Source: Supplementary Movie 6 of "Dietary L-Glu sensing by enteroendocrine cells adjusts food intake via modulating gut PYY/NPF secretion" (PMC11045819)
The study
The authors work on enteroendocrine cells, the scattered hormone-secreting cells of the adult Drosophila midgut. They ask how these cells respond to nutrients, and whether their calcium activity is related to release of the peptide NPF and to feeding.

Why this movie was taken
It is one of a set in which known regulators of cytosolic calcium are knocked down, alongside a control with no knockdown. Here the target is SERCA, the pump that moves calcium from the cytosol into the ER. The tap1.3-B-Gal4 driver expresses both the SERCA RNAi and the calcium sensor GCaMP6f (green, brighter when cytosolic calcium is higher) in a subset of midgut enteroendocrine cells. The guts come from mated females 3-5 days after eclosion, raised on cornmeal food, and are dissected and imaged live in a gelatin-based gel at 25 °C. Single panel, single confocal plane, about one image per second for about 10 min; the printed clock runs from 0 to 09:58.507 (min:s). Scale bar 20 µm.

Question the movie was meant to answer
What does the calcium signal in these cells do over time when SERCA is knocked down?

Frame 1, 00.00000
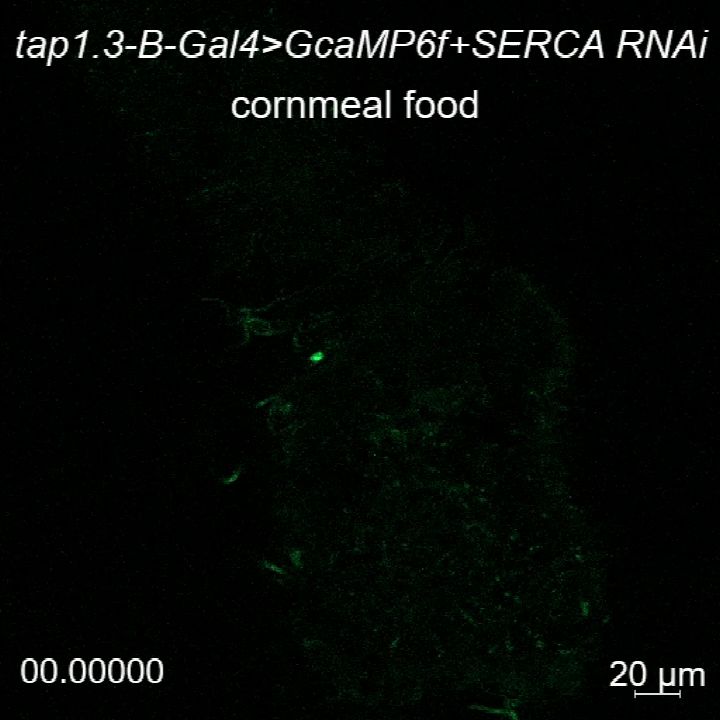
The adult fly midgut is a one-layered epithelial tube, mostly absorptive enterocytes, with enteroendocrine cells scattered singly or in small groups among them. These cells sense gut contents and release peptides such as NPF from dense-core vesicles, a step that in secretory cells generally depends on cytosolic calcium. Calcium enters through plasma membrane channels or leaves the ER through IP3 or ryanodine receptors. SERCA then pumps it back, which helps end each rise and refills the store for the next one. Knocking SERCA down could therefore empty the store so that release-driven transients fail, and could also leave cytosolic calcium high, because an empty store opens Stim/Orai entry channels; in fly midgut stem cells a SERCA inhibitor does raise calcium [PMC5451214].

At the start, nearly all of the gut in this plane is dim. One compact body about 5 µm across, near one edge of the gut, is clearly bright; it is probably an enteroendocrine cell, or part of one cut by the plane, with raised cytosolic calcium. The faint slivers along that edge could be labelled cells with low calcium, but the thin branched strands look more like autofluorescent tracheae, and the speckle across the tissue is probably background. One frame cannot show whether the bright cell is mid-transient or persistently high.

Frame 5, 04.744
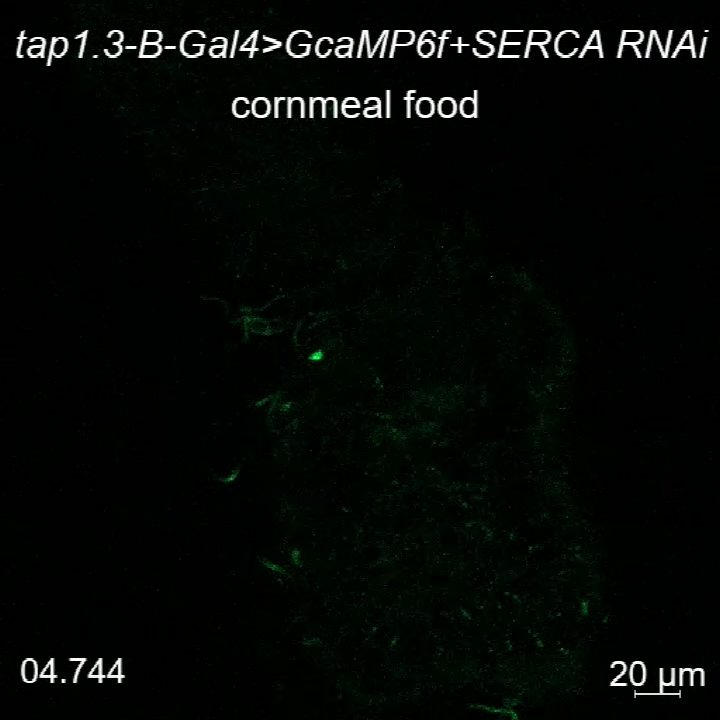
The bright cell holds its signal across these roughly five seconds: GCaMP6f in it is as strong as at the start to within a few percent, and no other cell has lit up. GCaMP6f itself typically dims within a second or so of calcium falling, so a single brief spike at the start would probably have faded by now. If the brightness reflects raised calcium, the cell is keeping it up or topping it up repeatedly. Slow clearance with too little SERCA would fit, but so would the plateau of an ordinary slow transient, since calcium rises in non-neuronal secretory cells often last tens of seconds. A damaged cell leaking calcium, or simply a large amount of sensor, is also possible.

The slivers and branched strands along the gut edge keep their brightness, which fits autofluorescent tracheae or quiet cells and separates neither. Five seconds is too short to say that transients are lost.

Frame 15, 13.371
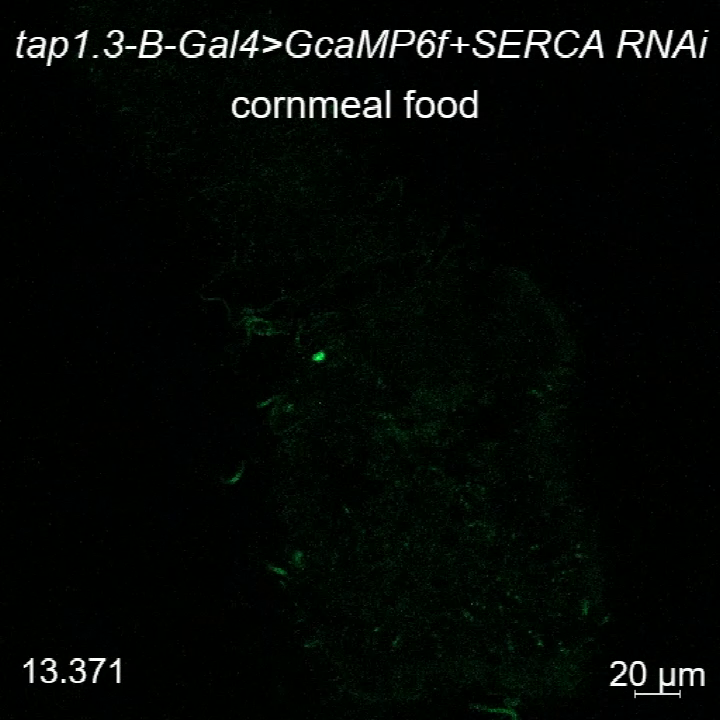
The bright cell still holds its GCaMP6f signal about 13 s into the movie, with no decay and no second cell joining it. If its calcium is raised, entry or leak must still be roughly balancing removal, or rises must be recurring faster than they can be resolved. The images shown here are about 4 s apart, so brief dips or spikes could be missed. Slowed uptake into the ER could stretch a rise over this time, with the plasma membrane pump and exchanger probably carrying much of the export, but a slow normal transient or a damaged cell is still possible.

The bright cell, the neighbouring slivers and the opposite gut wall all shift the same way by up to about 1 µm, which looks more like the whole gut settling in the gel than a local squeeze by visceral muscle. The cell's slightly rounder outline may simply reflect a different slice through it. The slivers show no clear independent rise or fall, so their identity stays open.

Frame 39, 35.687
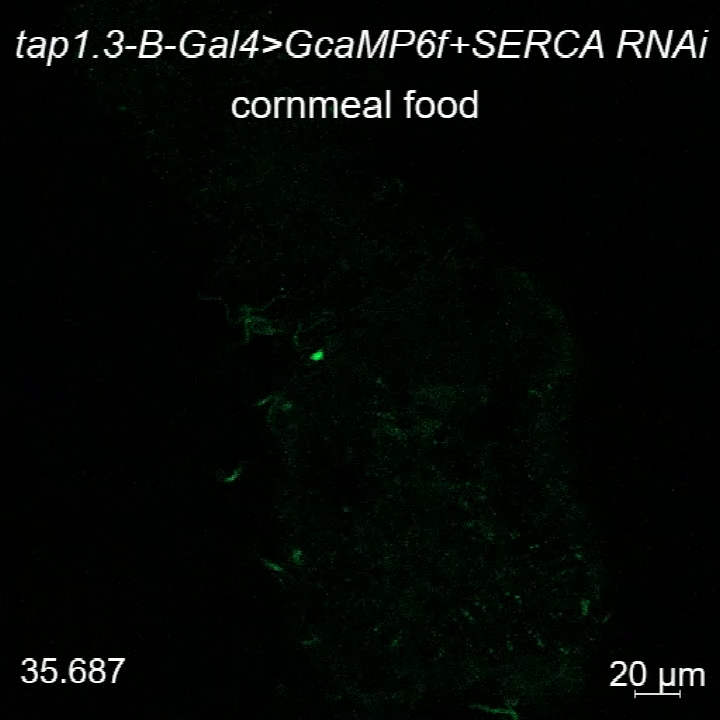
A second, much dimmer cell probably fires once in these 22 s. A small upright body beside one of the edge slivers brightens by about half at 17.8 s, is fading by 22 s and is back near its starting level by about 26 s. The sliver next to it and the bright cell do not brighten at that moment, so a focus shift is a poor explanation. It is probably a small calcium transient in a labelled enteroendocrine cell that otherwise sits at low calcium, or whose store can supply only a little; a rise of this length is within the range of single enteroendocrine flashes in the study's no-knockdown movie, but far weaker.

The bright cell behaves differently. Its GCaMP6f signal stays within a few percent of its mean for the whole interval, so after nearly 36 s it is unlikely to be in one brief transient. Continuing calcium entry or leak that balances export would fit; a long normal plateau, a damaged cell or heavy GCaMP6f expression at modest calcium still would too.

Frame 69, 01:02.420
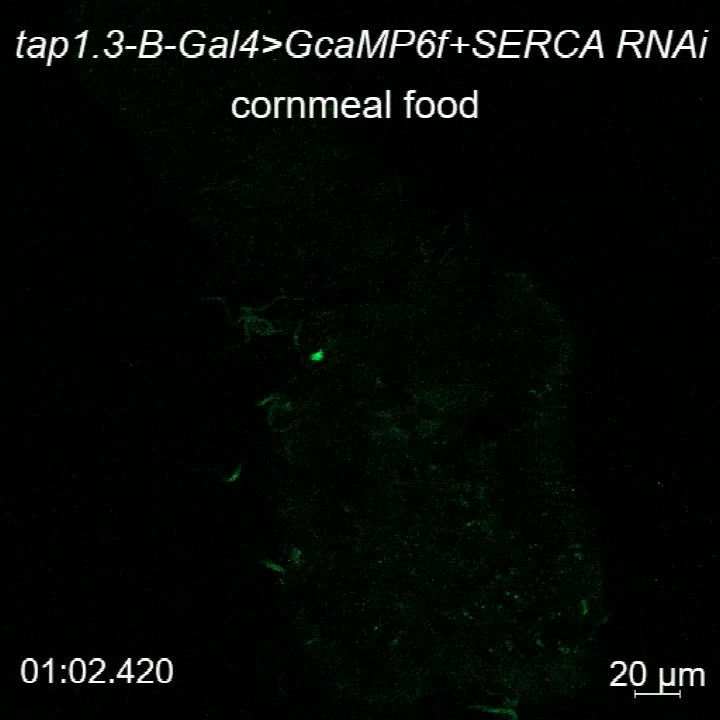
The bright probable enteroendocrine cell is still at a steady state after about a minute: its GCaMP6f signal stays strong in every image, with only frame-to-frame flicker of several percent, and the dimmer body that fired at 17.8 s does not fire again. The signal is not clipped at the display maximum, so swings of the size that no-knockdown cells make, from dim to nearly full brightness, would be obvious.

RNAi acts over days, so this cell has probably settled into a new calcium balance rather than being caught just after losing its pump. In many cells a depleted ER activates STIM, which opens Orai channels and sustains calcium entry. That could hold cytosolic calcium high without repeated ER release, but store content and entry are not measured here.

The cell shows no obvious swelling or sudden loss of signal, making acute rupture less likely, though slower damage or heavy sensor expression remains possible. The slivers along the gut edge remain steady too, so their identity is unresolved.

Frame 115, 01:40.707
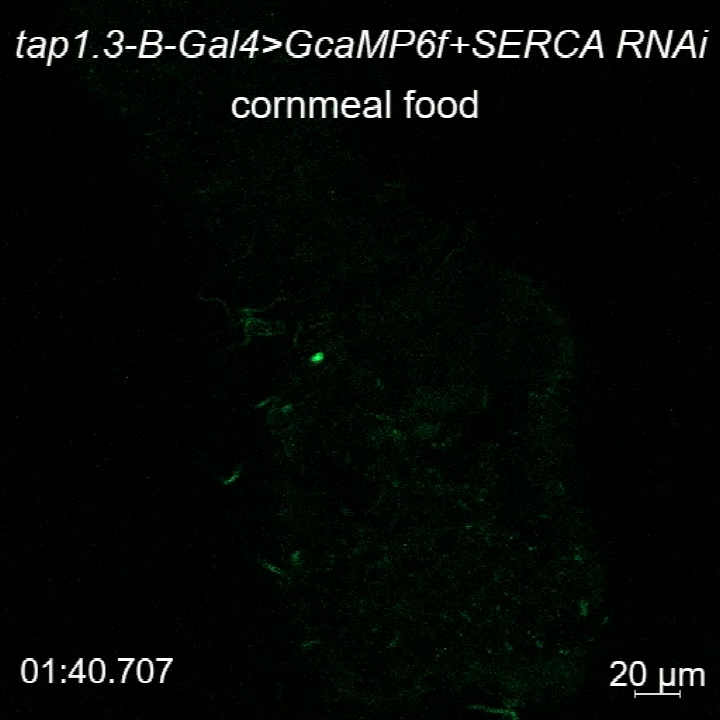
The calcium state of the gut shows no visible change in this interval: the probable enteroendocrine cell keeps a strong GCaMP6f signal in every image to about 1 min 41 s, and no other cell lights up. With no fall or recovery over 100 s, one slow transient is becoming a less likely explanation. Enteroendocrine cells of the middle midgut elsewhere oscillate at about 15 mHz, roughly once a minute, in explanted guts [PMC9450890], and in the study's no-knockdown movie single cells flash repeatedly and fall back to dim. This cell has now stayed bright through more than one such period. Oscillations driven by the ER need SERCA to refill the store between rises, so the flat signal fits their loss, though one cell cannot show that it would have oscillated with normal SERCA.

The cell also keeps its sensor. If the signal is GCaMP6f, a soluble protein, gross membrane rupture is unlikely, though a small calcium leak remains possible. The tissue shifts by less than 1 µm at the end, without a change in the cell's signal.

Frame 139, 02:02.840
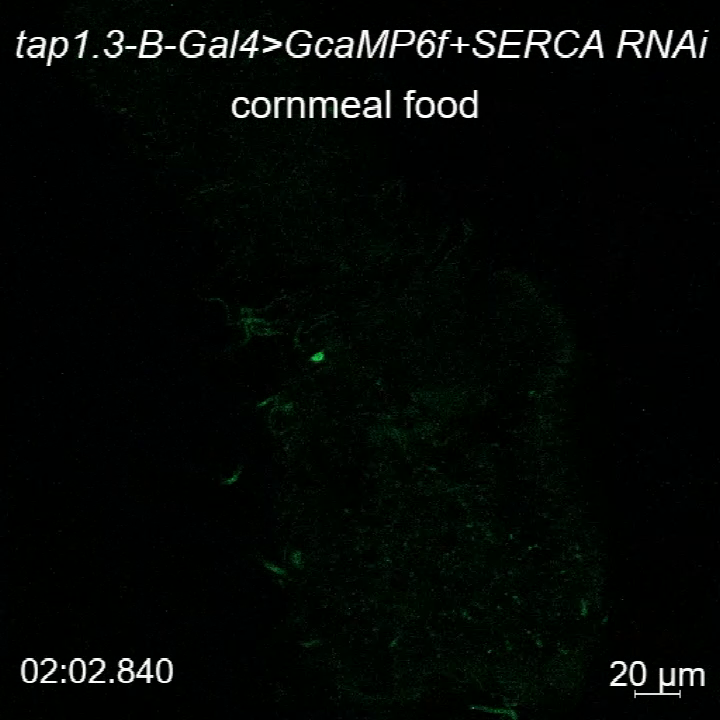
The gut's calcium state holds for most of another 22 s, with no other cell firing, but the bright probable enteroendocrine cell ends about an eighth dimmer than its usual level in the last two images, at 01:58 and 02:02. It also looks more notched. The structures around it do not dim by more than their normal scatter, so a shift of focus is not clearly supported; a slight fall in calcium or a slightly different slice through the cell are both possible. The dip is tiny beside the fall from flash to rest in no-knockdown cells, which lose most of their signal. The notch could be the edge of the nucleus, which GCaMP6f largely avoids, but at this size that is a guess.

If calcium really is high, two minutes of it raises a question about secretion: in other endocrine cells, sustained calcium can keep dense-core vesicles fusing until the releasable pool runs down. Nothing here reports NPF release.

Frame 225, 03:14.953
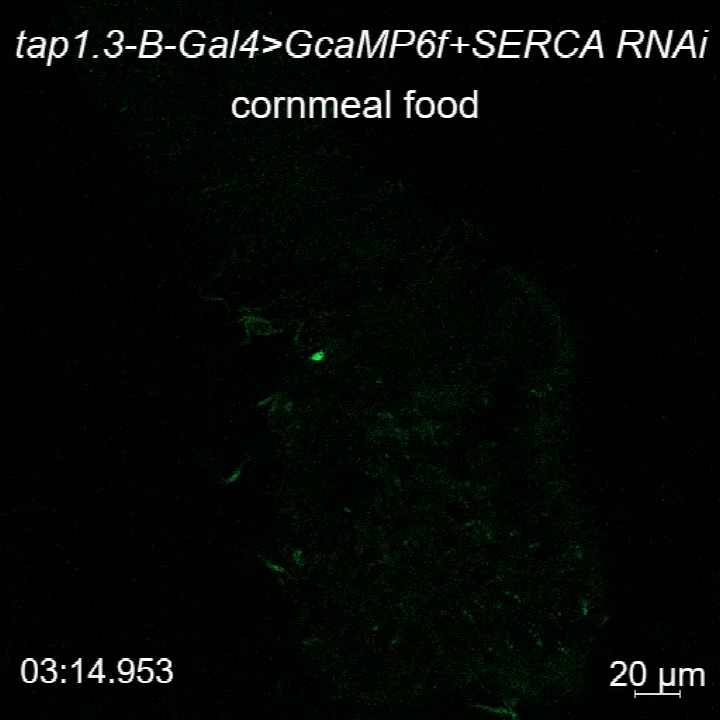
The gut's calcium state shows no lasting change over these 72 s. The probable enteroendocrine cell recovers from its small dip within some ten to twenty seconds and then carries its usual strong GCaMP6f signal to more than three minutes, varying by several percent between images about 4 s apart. No second cell clearly lights up; the dim body that fired at 17.8 s may be slightly brighter around 02:32, but within its noise.

The cell looks full again, without its earlier notch. That fits either a slightly shifting slice or a small, reversible change in calcium, and it weakens the guess that the notch marked the nucleus.

Such a long hold favours a maintained balance over one slow transient. If calcium is truly raised, plasma membrane export is probably offsetting entry and leak without bringing the cell back to rest. Heavy sensor expression remains another reading, but less favoured: no-knockdown cells with the same driver fall to about a quarter of their flash brightness at rest, and this cell stays near three-quarters of that flash level. The slivers along the gut edge stay steady.

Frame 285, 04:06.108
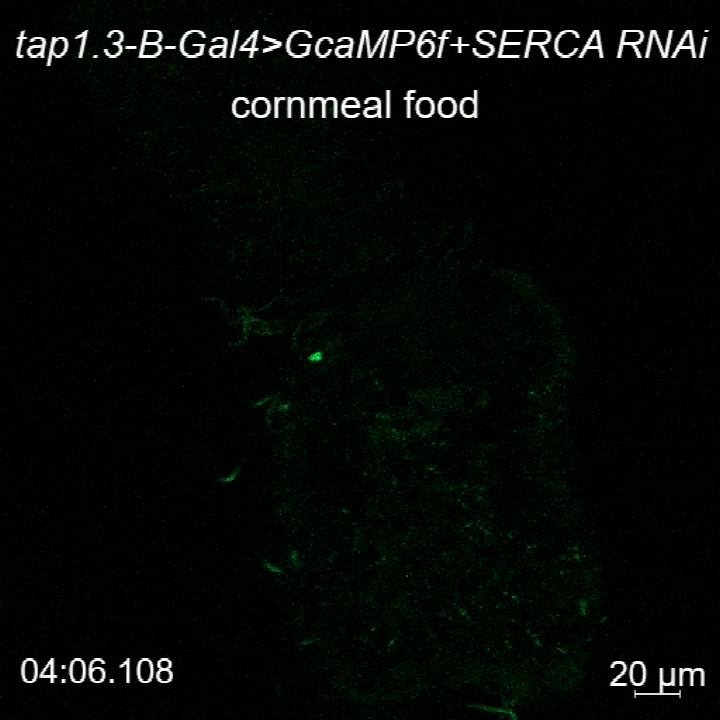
The gut's calcium state again shows no visible change. The probable enteroendocrine cell stays strongly bright past four minutes in every image, and no second cell lights up. If its calcium is truly raised, extrusion across the plasma membrane must by now roughly match entry. Mitochondria can buffer a rise, but at steady state they release calcium as fast as they take it up, so they cannot offset entry for minutes.

The cell has shown no clear calcium-dependent change, so besides heavy sensor expression, an autofluorescent body cannot be strictly excluded, although it is far brighter than any of the strands.

The strands beside it form a fine, branching tree, which supports the tracheal reading for them. The separate slivers along the gut edge move by about 1 µm or less without brightening, and stay unidentified. Such small movement suggests that the visceral muscle is largely quiet here, or held by the gel.

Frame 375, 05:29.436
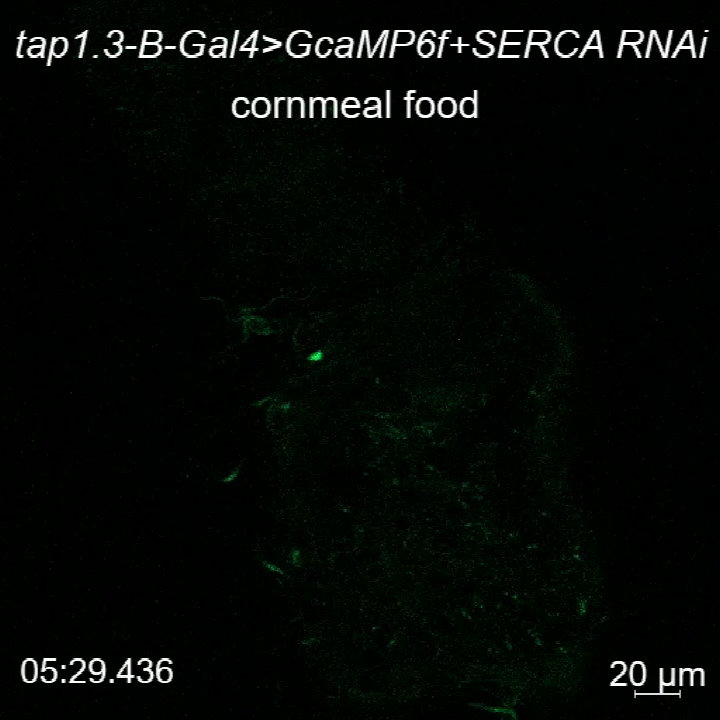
The gut's calcium state again does not visibly change over these 83 s. The probable enteroendocrine cell stays strongly bright to about five and a half minutes, with no clear fall and recovery in images about 4 s apart, and no second cell or edge sliver lights up. One image at about 05:03 is roughly a sixth brighter than usual, but this is gone in the next few seconds and is close to the normal flicker.

If the signal is calcium, the level need not be extreme: GCaMP6f has a half-maximal response near 220 nM at 20 °C [PMC5138832], so a moderate, tolerated rise could keep it bright. That would fit the cell holding its compact form and its sensor, whereas severe overload usually damages mitochondria and membranes, though often over longer times than this.

A slow drift of a few percent could still pass unnoticed, but not a return to rest. The long plateau is compatible with loss of store cycling and continued calcium entry; heavy sensor expression or autofluorescence would look equally flat.

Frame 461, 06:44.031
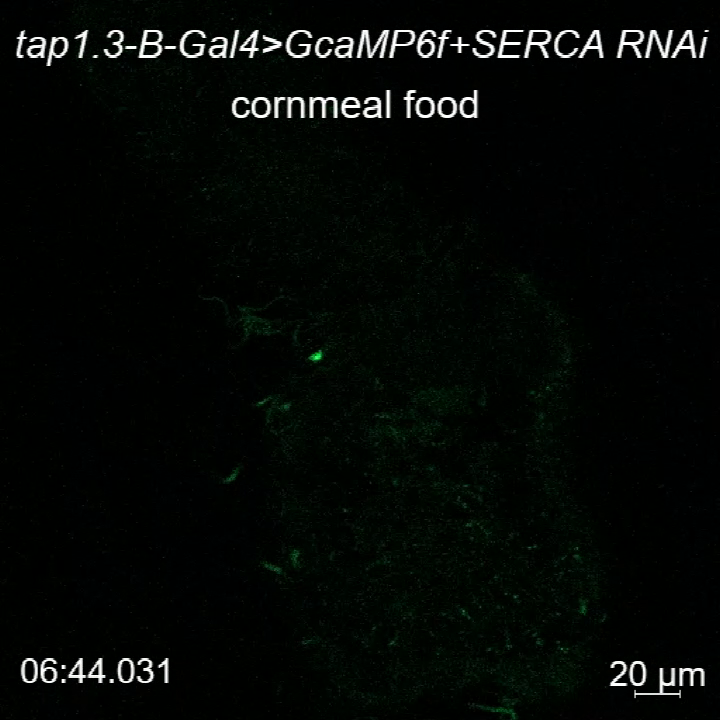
The gut's calcium state still does not visibly change. The probable enteroendocrine cell stays strongly bright to 6 min 44 s, varying by about a tenth at most around its mean, and no other cell lights up. Its size and signal at the end are within a few percent of normal, so there is no sign of calcium falling. The tracheal strands and slivers have faded gradually by a few percent since the start, as bleaching would give, while the cell has not.

If this is calcium, the cell is probably held above rest by continuing entry or leak that plasma membrane export does not fully overcome; nothing shows that the cell regulates itself to this level. Rhythms with periods from about ten seconds to a minute or two are unlikely as well, since images every 4 s show no regular swing above the flicker.

An autofluorescent body would also persist, but it might be expected to fade as the other autofluorescent-looking structures do.

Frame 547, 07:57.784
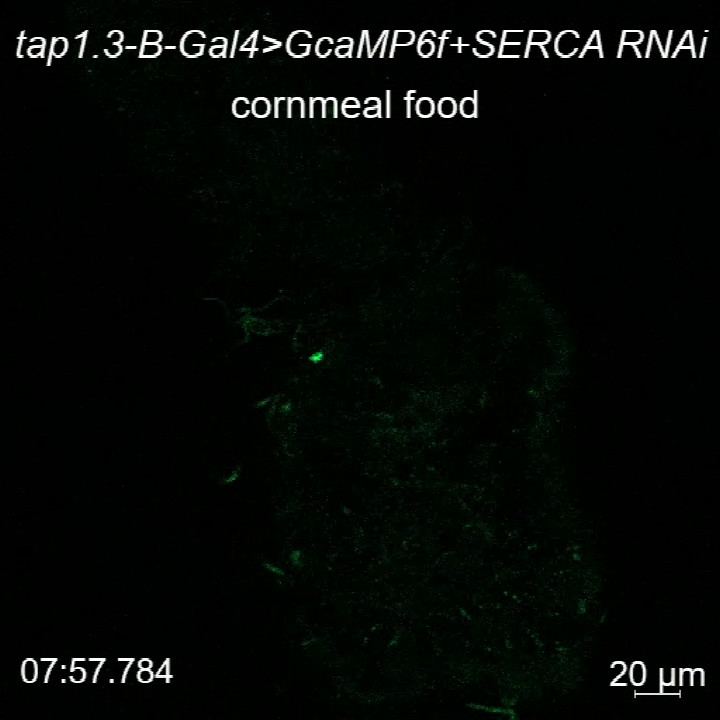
The gut's calcium state still does not visibly change up to almost eight minutes. The probable enteroendocrine cell stays strongly bright in images about 4 s apart, with no clear fall and recovery, and no second cell or edge sliver lights up. Its signal averages the same as before and wavers by several percent without a trend.

The silence elsewhere is unlikely to be only a missing stimulus. No nutrient is described as being added during this recording, yet in the study's no-knockdown movie, also from cornmeal-raised flies, several cells flash repeatedly without one. Labelled cells that are present but dim here may have too little stored calcium to respond, or this plane may simply contain few of them; the movie cannot separate these, and differences between individual guts or gut regions could contribute.

The unchanging signal of the bright cell could still come from a passive balance between leak and export, from heavy sensor expression or from autofluorescence.

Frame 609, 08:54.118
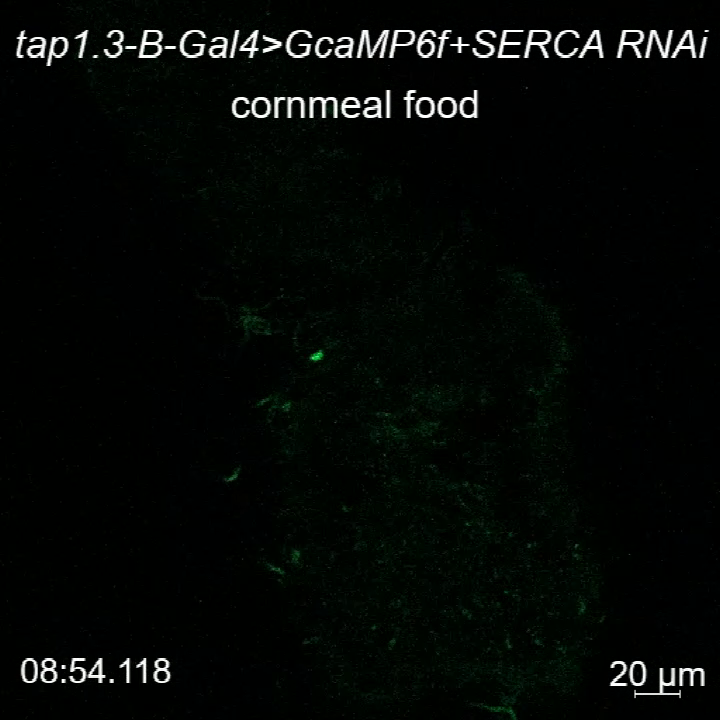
The gut's calcium state still does not visibly change up to almost nine minutes. The probable enteroendocrine cell stays strongly bright, with no clear fall and recovery; it averages about 4% dimmer than before, no more than mild bleaching would give, and its slightly smaller look in the last frame is within the usual flicker. No second cell lights up, and the edge slivers keep their shape.

If the signal is calcium, the cell shows no sign of progressive failure after dissection. A cell running short of ATP would be expected to lose plasma membrane calcium export and so brighten further, which it does not. RNAi usually leaves some of its target behind, so residual SERCA may still be filling the ER enough for the cell to survive; knockdown strength is not shown here. The flat signal therefore fits a disturbed calcium balance, but on its own does not rule out heavy sensor expression or autofluorescence.

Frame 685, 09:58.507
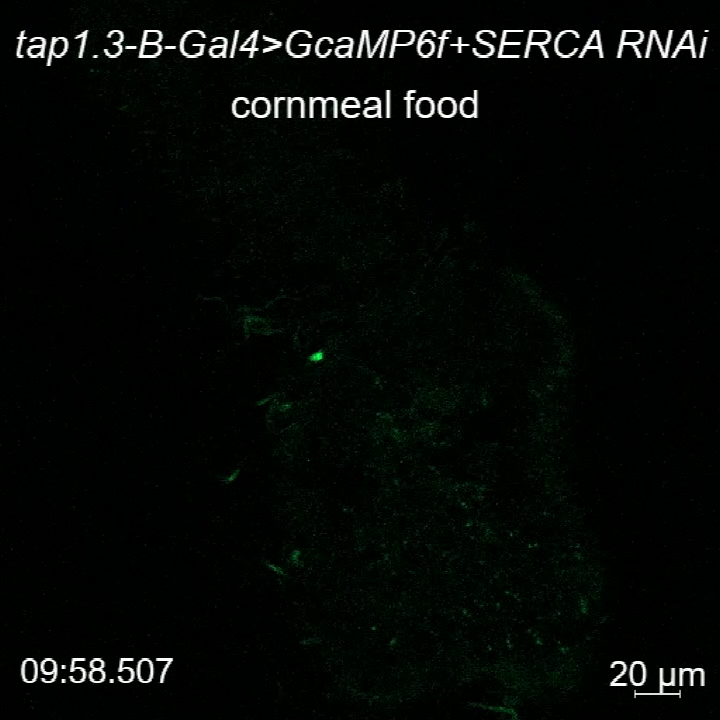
The gut reaches the end of the recording, almost ten minutes in, with its calcium state essentially unchanged. The probable enteroendocrine cell is still strongly bright. It gives its one clear upward blip at 09:54, about a fifth above its usual level in a single image, and is nearly back by 09:58; this may be a small calcium rise on top of the plateau, or a slightly different slice. No second cell or edge sliver lights up.

Once the ER store's content is steady, its uptake and leak cancel, so slow clearance into the ER cannot by itself hold cytosolic calcium high. If calcium is raised, the cause is more probably extra entry, such as store-operated entry through Orai, or reduced export across the plasma membrane.

This bright cell thus shows a persistent signal without the large rises and falls of no-knockdown cells, which flash and return to dim with the same driver. That contrast favours a real effect of the knockdown, but it rests on one cell; removing external calcium would test for continued entry.

